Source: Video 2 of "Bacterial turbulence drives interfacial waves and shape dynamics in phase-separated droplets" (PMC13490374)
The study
The authors mix two polymers, polyethylene glycol (PEG) and dextran, which separate into dextran-rich droplets surrounded by a PEG-rich liquid. They add motile E. coli (strain BW25113), which go into the dextran-rich phase, and ask how swimming bacteria inside a droplet affect its liquid boundary. Droplets without bacteria and with two bacterial densities are compared.

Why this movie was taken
It shows the lower of the two bacterial densities, with bacteria filling about 21 ± 4% of the droplet volume. Grey levels show fluorescein-labelled dextran, so bright regions are the dextran-rich phase and the dark surroundings are the PEG-rich phase; the bacteria carry no colour of their own. It is a single panel, a three-dimensional spinning disk confocal view seen from the top, in a drawn box of 110 × 110 × 200 µm. Droplets crossing the box sides are cut off. The clock is in seconds, running from 0.0 to 76.4 s. Scale bar 20 µm, valid for the uppermost surface of the box.

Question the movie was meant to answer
What do the shape, position and number of the droplets do over time at this bacterial density?

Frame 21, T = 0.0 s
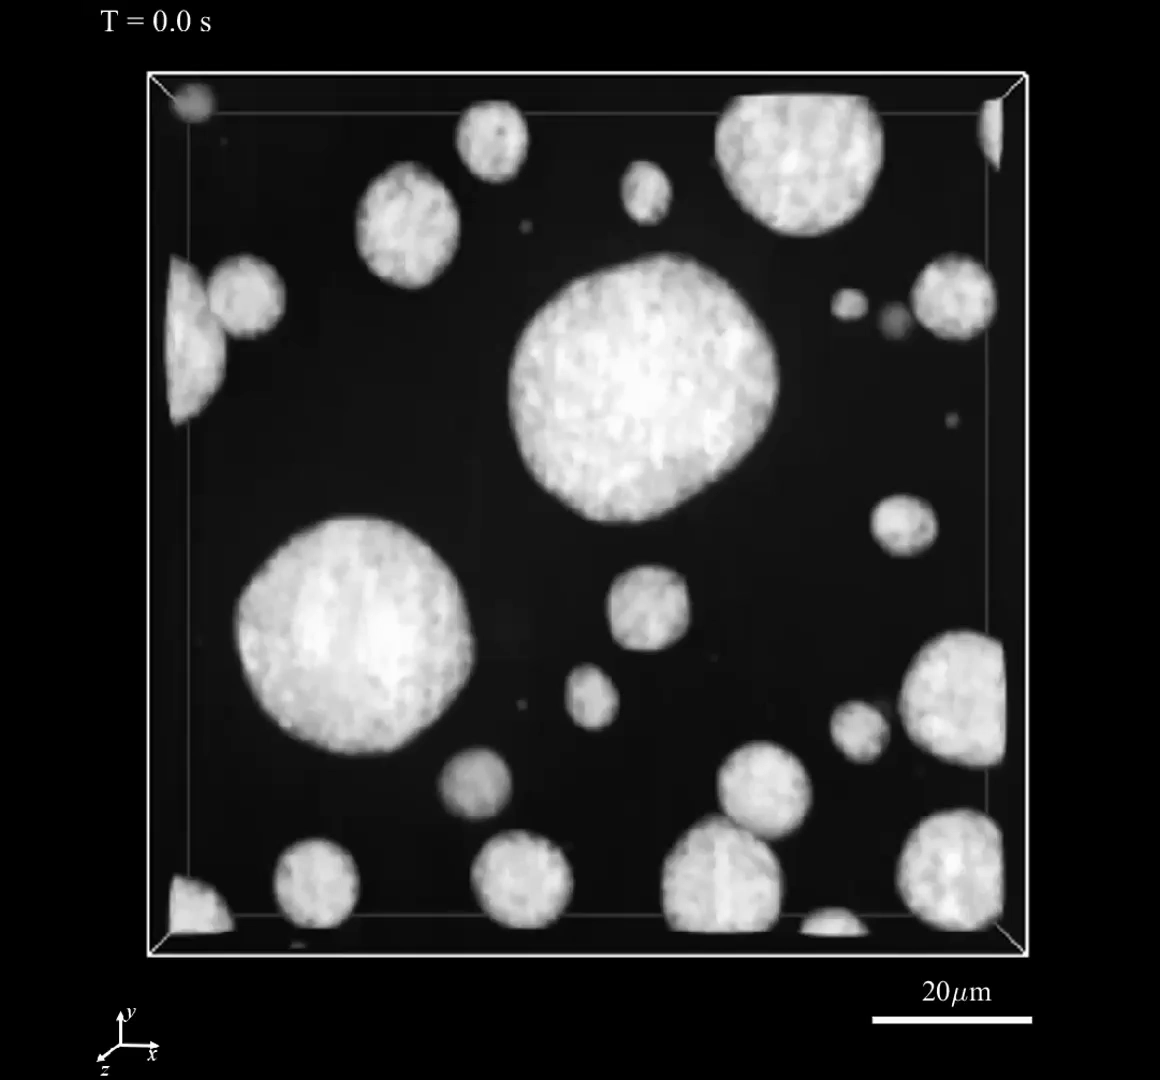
Each droplet is a small liquid compartment of dextran-rich phase in which motile E. coli are confined. A swimming cell turns its flagellar bundle to push its body forward with a force of about a piconewton, and it reorients by tumbling or by hitting a boundary. In other PEG-dextran mixtures the tension of the liquid boundary is very low, typically 1-100 micronewtons per metre and about 0.2 close to the critical point (PMC6465328), so at the low end of that range cells pressing on it together could plausibly bend it. Tension opposes them by pulling each droplet back toward a sphere. Without activity, such droplets should stay round, drift, settle and merge slowly when they touch. The experiment asks whether bacteria filling about a fifth of the volume alter that behaviour.

At the start, the dextran is already divided into about two dozen separate droplets, from a few micrometres to roughly 30 µm across. Most are nearly round, so tension still dominates their overall shape, but the large central droplet has a flattened flank and blunt corners, and several small ones are oval, as expected if cells are pushing from within. The mottled dextran signal probably includes unlabelled bacteria that exclude the dye. Two pairs appear to touch, though they may lie at different depths, and one frame cannot show motion.

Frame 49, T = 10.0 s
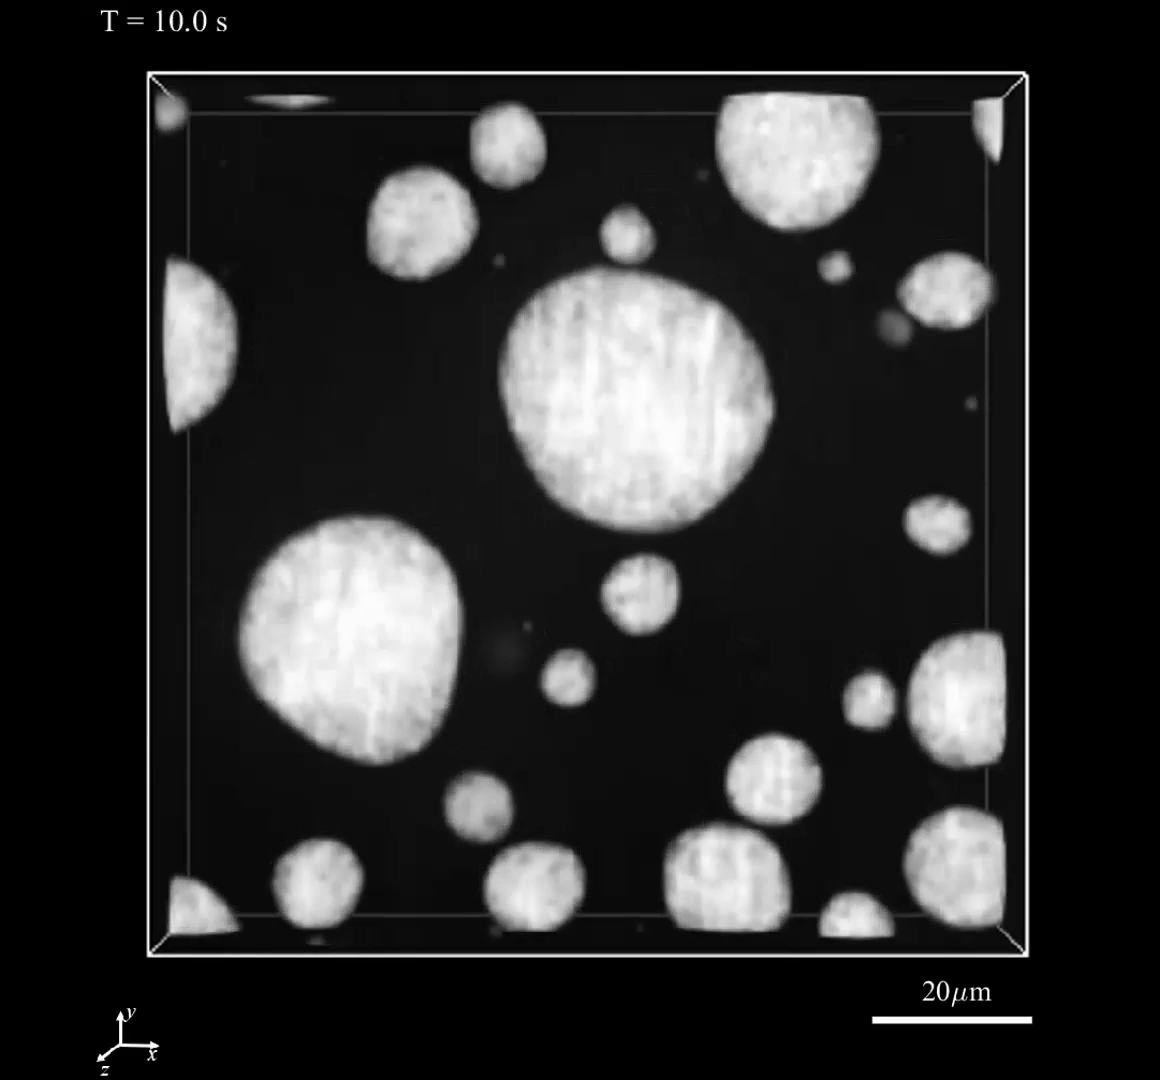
The bacteria keep deforming their droplets while interfacial tension keeps rounding them up, so shapes fluctuate without settling. The large central droplet loses its flattened flank within 1.4 s, then forms blunt corners at different places, while the large lower-left droplet stretches obliquely to about 34 by 27 µm, rounds up, and elongates along another axis. Passive relaxation should only make droplets rounder, and thermal ripples would typically be well below a micrometre even at micronewton-per-metre tension. Neighbours deform in different directions, which argues against a shared flow. The likely cause is groups of swimmers, or the flows they drive together, pushing on the same patch of boundary for a second or so, though the cells themselves are not resolved.

One coalescence occurs. A droplet about 10 µm across sits against the cut-off left-hand droplet, separates by a narrow gap at 5.0 s, touches again at 5.7-6.4 s, and by 7.1 s a single smooth, enlarged outline has replaced both. The contact persisted or recurred for seconds, but once the PEG-rich film broke, tension merged the two within 0.7 s. The lower pair that appeared to touch has not merged. Other droplets drift by a few micrometres, and none visibly divides.

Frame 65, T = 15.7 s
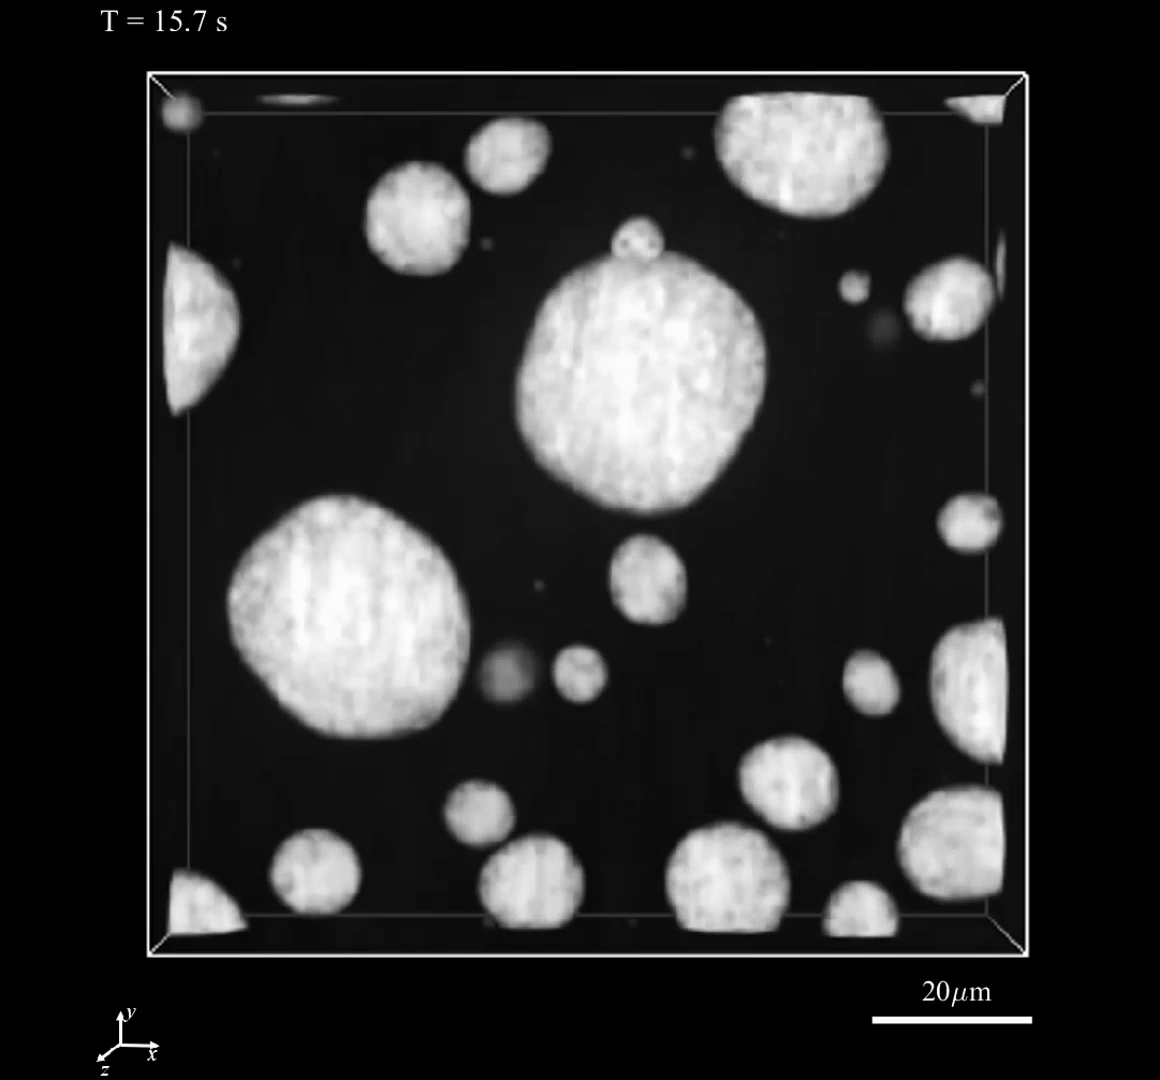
The swimmers keep supplying stresses that change direction within about a second, and tension never brings the large droplets to a stable shape. The central droplet stretches sideways to roughly 37 by 31 µm by 12.9 s, is longest along the perpendicular axis by 14.3 s, and is rounder again at 15.7 s. Viscosity dominates at this scale, so passive recoil would stop at a sphere rather than overshoot; new active forcing is needed, or the stretched droplet turned bodily. The lower-left droplet changes on its own schedule, from round to upright to oblique.

The small droplet above the central one overlaps it at 12.9 s, separates, then overlaps again without merging. It may sit at another depth, or a PEG-rich film may still separate them. A faint droplet beside the lower-left one brightens, probably as it shifts in depth rather than forming anew. No fusion or division is evident, so the boundaries fluctuate strongly while the droplets stay whole.

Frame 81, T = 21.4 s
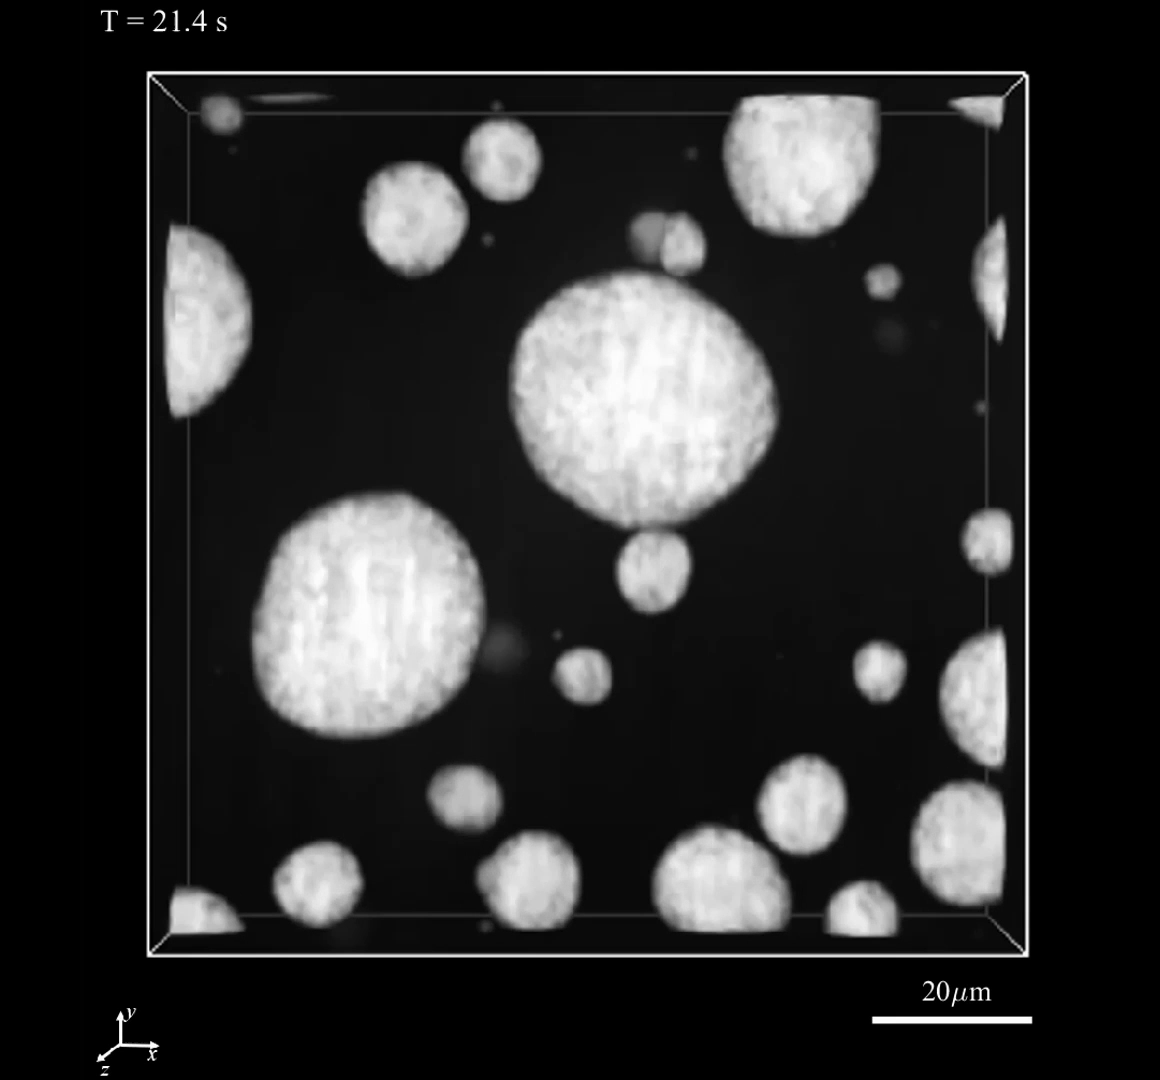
The bacteria keep reshaping the boundaries, and one droplet fuses with a neighbour during this interval. Near the right side of the box, an oval droplet about 11 µm across lies against the edge of a cut-off droplet through 20.0 s. At 20.7 s the two already form one body, caught with a broad lobe tapering along the box side, and by 21.4 s that lobe has been drawn into a smooth cap. This is coalescence seen part-way: the PEG-rich film broke between two frames, and tension then needed roughly another 0.7 s to pull the merged liquid round, about a centre outside the box.

Elsewhere the forcing remains local and brief. The central droplet extends obliquely at 16.4 s, rounds by 18.6 s, lengthens upright at 20.0 s, stretches along a new diagonal to about 36 by 29 µm at 20.7 s, and draws a blunt tip sideways by 21.4 s. A 13 µm droplet flattens on one flank at 20.0 s and recovers by 21.4 s, so smaller droplets are also deformed.

A fainter droplet emerges from beside the central one, probably previously hidden at another depth rather than budded off. No division is evident.

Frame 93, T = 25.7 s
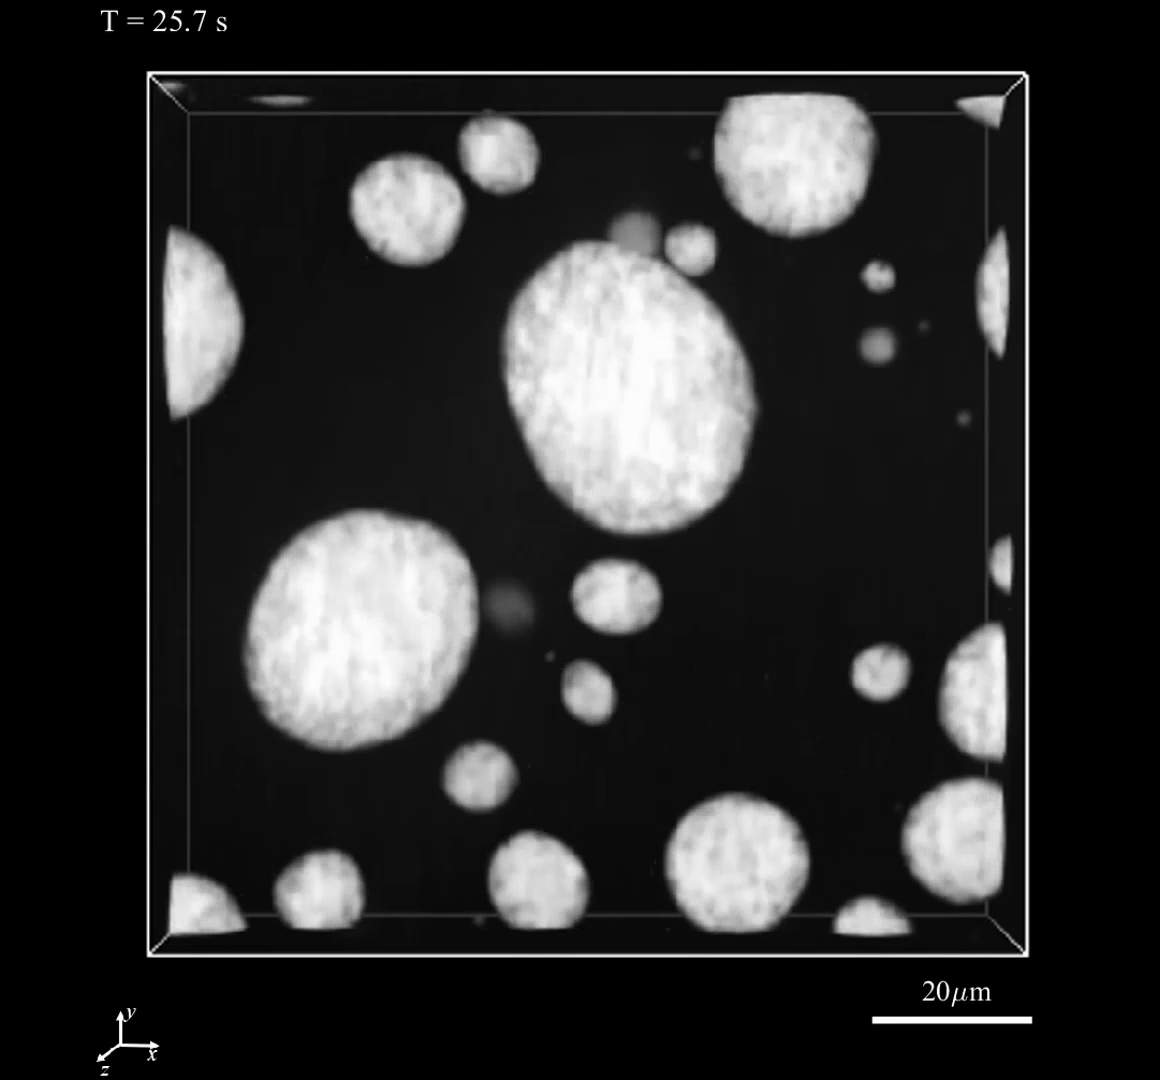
Two neighbouring droplets near the lower edge fuse, in full view. One about 10 µm across and one at least 15 µm across, the larger cut off by the box, stay pressed close together until 25.0 s, but by 25.7 s a single, nearly round droplet about 17.5 µm across lies between their former positions. This size roughly matches their pooled volume. Long contact followed by quick merging suggests that draining the PEG-rich film was the slow step; once it broke, tension rounded the pair within 0.7 s. Bacterial pushing may have thinned the film, though drift alone could also do this.

Contact does not guarantee fusion: the droplet just below the central one touches or overlaps it until 22.9 s, then moves away whole. A bump on another lower droplet is gone by 23.6 s, perhaps an absorbed satellite, a retracted protrusion or a small droplet now hidden.

The bacteria still reshape the central droplet, which reaches about 38 by 29 µm at 22.9 s, widens sideways by 25.0 s and is oblique again 0.7 s later. No droplet visibly divides.

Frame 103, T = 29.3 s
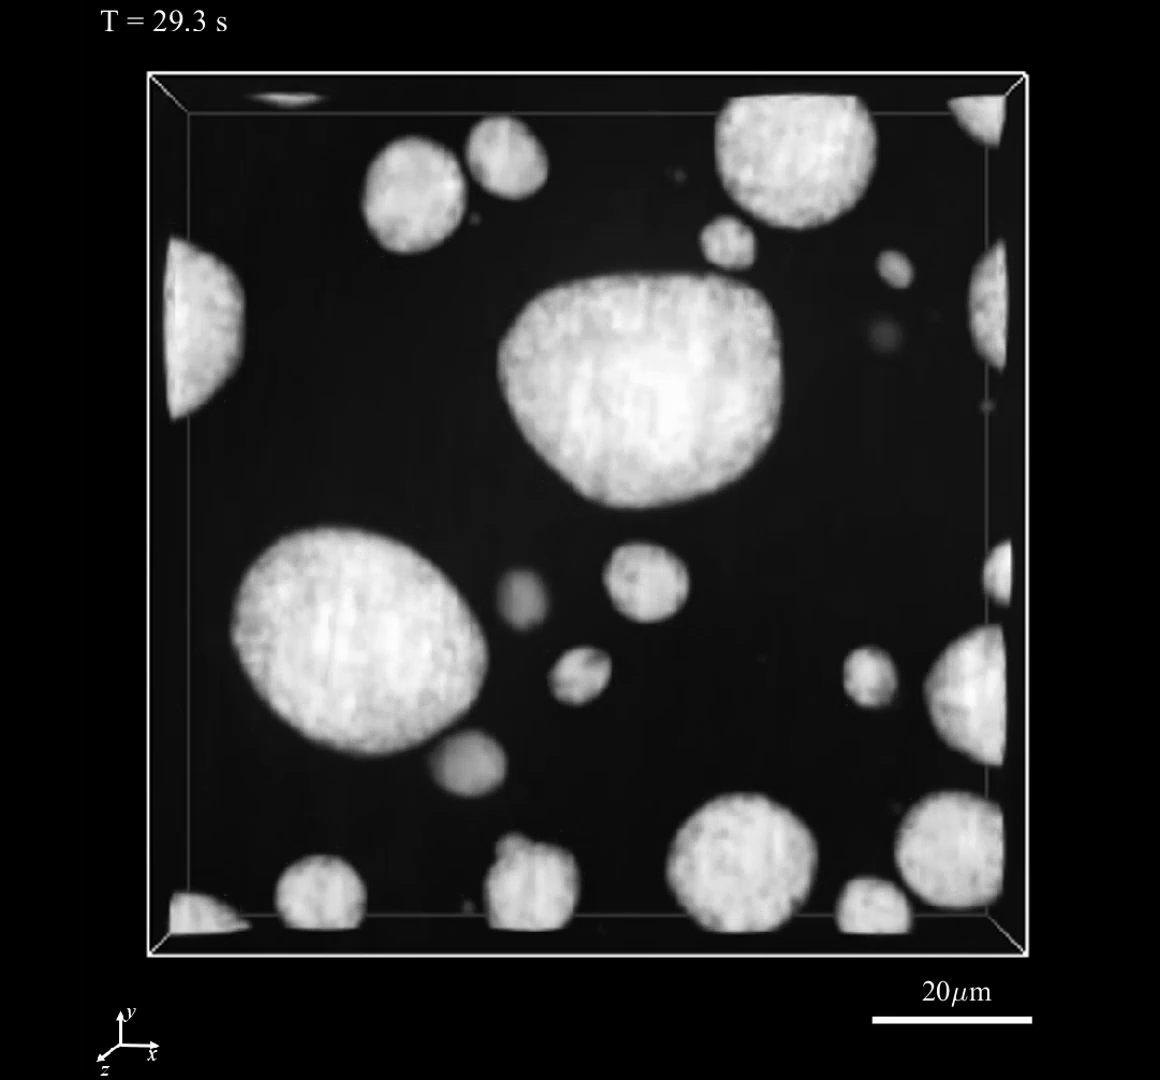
The swimmers keep driving the central droplet through new shapes faster than tension can hold it round. From obliquely upright at 25.7 s, it gains a flat lower flank and a pointed top, then becomes a sideways ellipse by 27.1 s and leans along a diagonal at 27.9 s. It is still wider than tall at 28.6 s, about 34 by 30 µm, and 0.7 s later it has a flattened top and a squared shoulder, about 36 by 29 µm. A flat side with corners cannot come from rotating an ellipsoid, so local boundary stress is likely. The lower-left droplet separately lengthens along a new diagonal.

Even a droplet about 4 µm across, near the upper right, turns oval and briefly pointed. It would hold only a handful of bacteria, so individual cells may suffice at that size.

A small bump appears on a lower droplet by 27.9 s and persists. If it is the bump lost earlier, absorption is less likely than a hidden neighbour or recurrent protrusion. The faint droplet above the central one is covered gradually between 27.1 and 29.3 s, which fits slipping beneath it better than sudden fusion; no division is evident.

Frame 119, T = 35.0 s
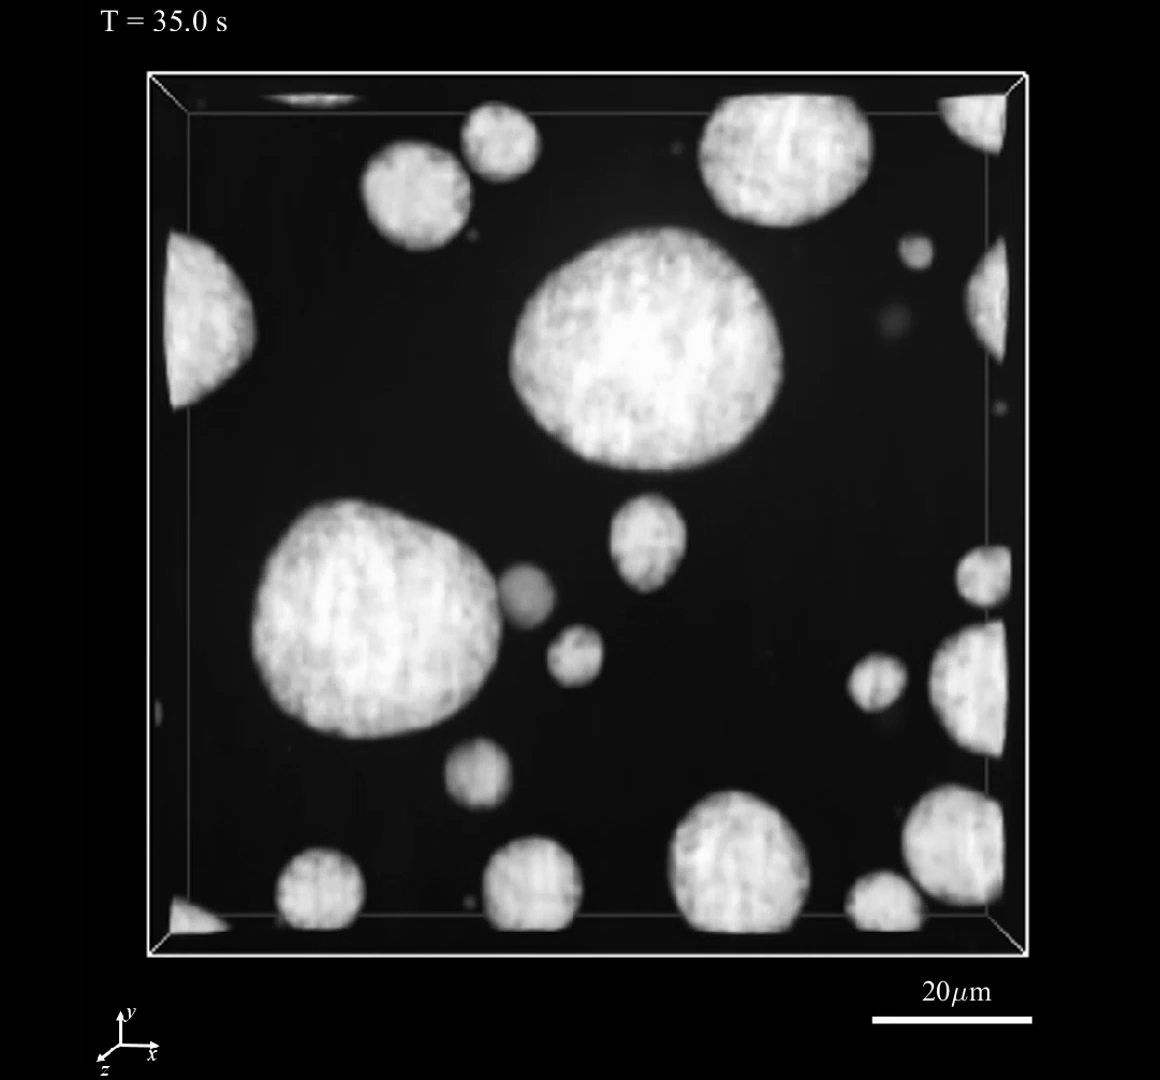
The bacteria keep redirecting their push on the boundary, and the central droplet probably absorbs a small neighbour. That neighbour, about 7 µm across, slides along the central droplet's upper side, meets it with a tapered outline at 32.1 s and is gone by 32.9 s. Its loss between two frames while in apparent contact makes fusion likely, but it may have slipped underneath; it would add only about 1% to the larger volume, so size cannot decide. The bump on the lower droplet flattens at 32.1 s and is gone by 32.9 s, again absorbed or hidden.

At 32.1 s the central droplet stretches along one diagonal, about 37 by 29 µm, with a lip protruding beyond a slightly indented flank, and by 32.9 s it lies along the opposite diagonal. Tension would erase such a lip, so swimmers probably pushed it out locally. The droplet below touches or overlaps the central one at 32.9 s, yet separates intact by 33.6 s.

The lower-left droplet is round at 32.1 s, lies obliquely stretched at 32.9 s, then gains a flattened shoulder by 35.0 s. No droplet visibly divides.

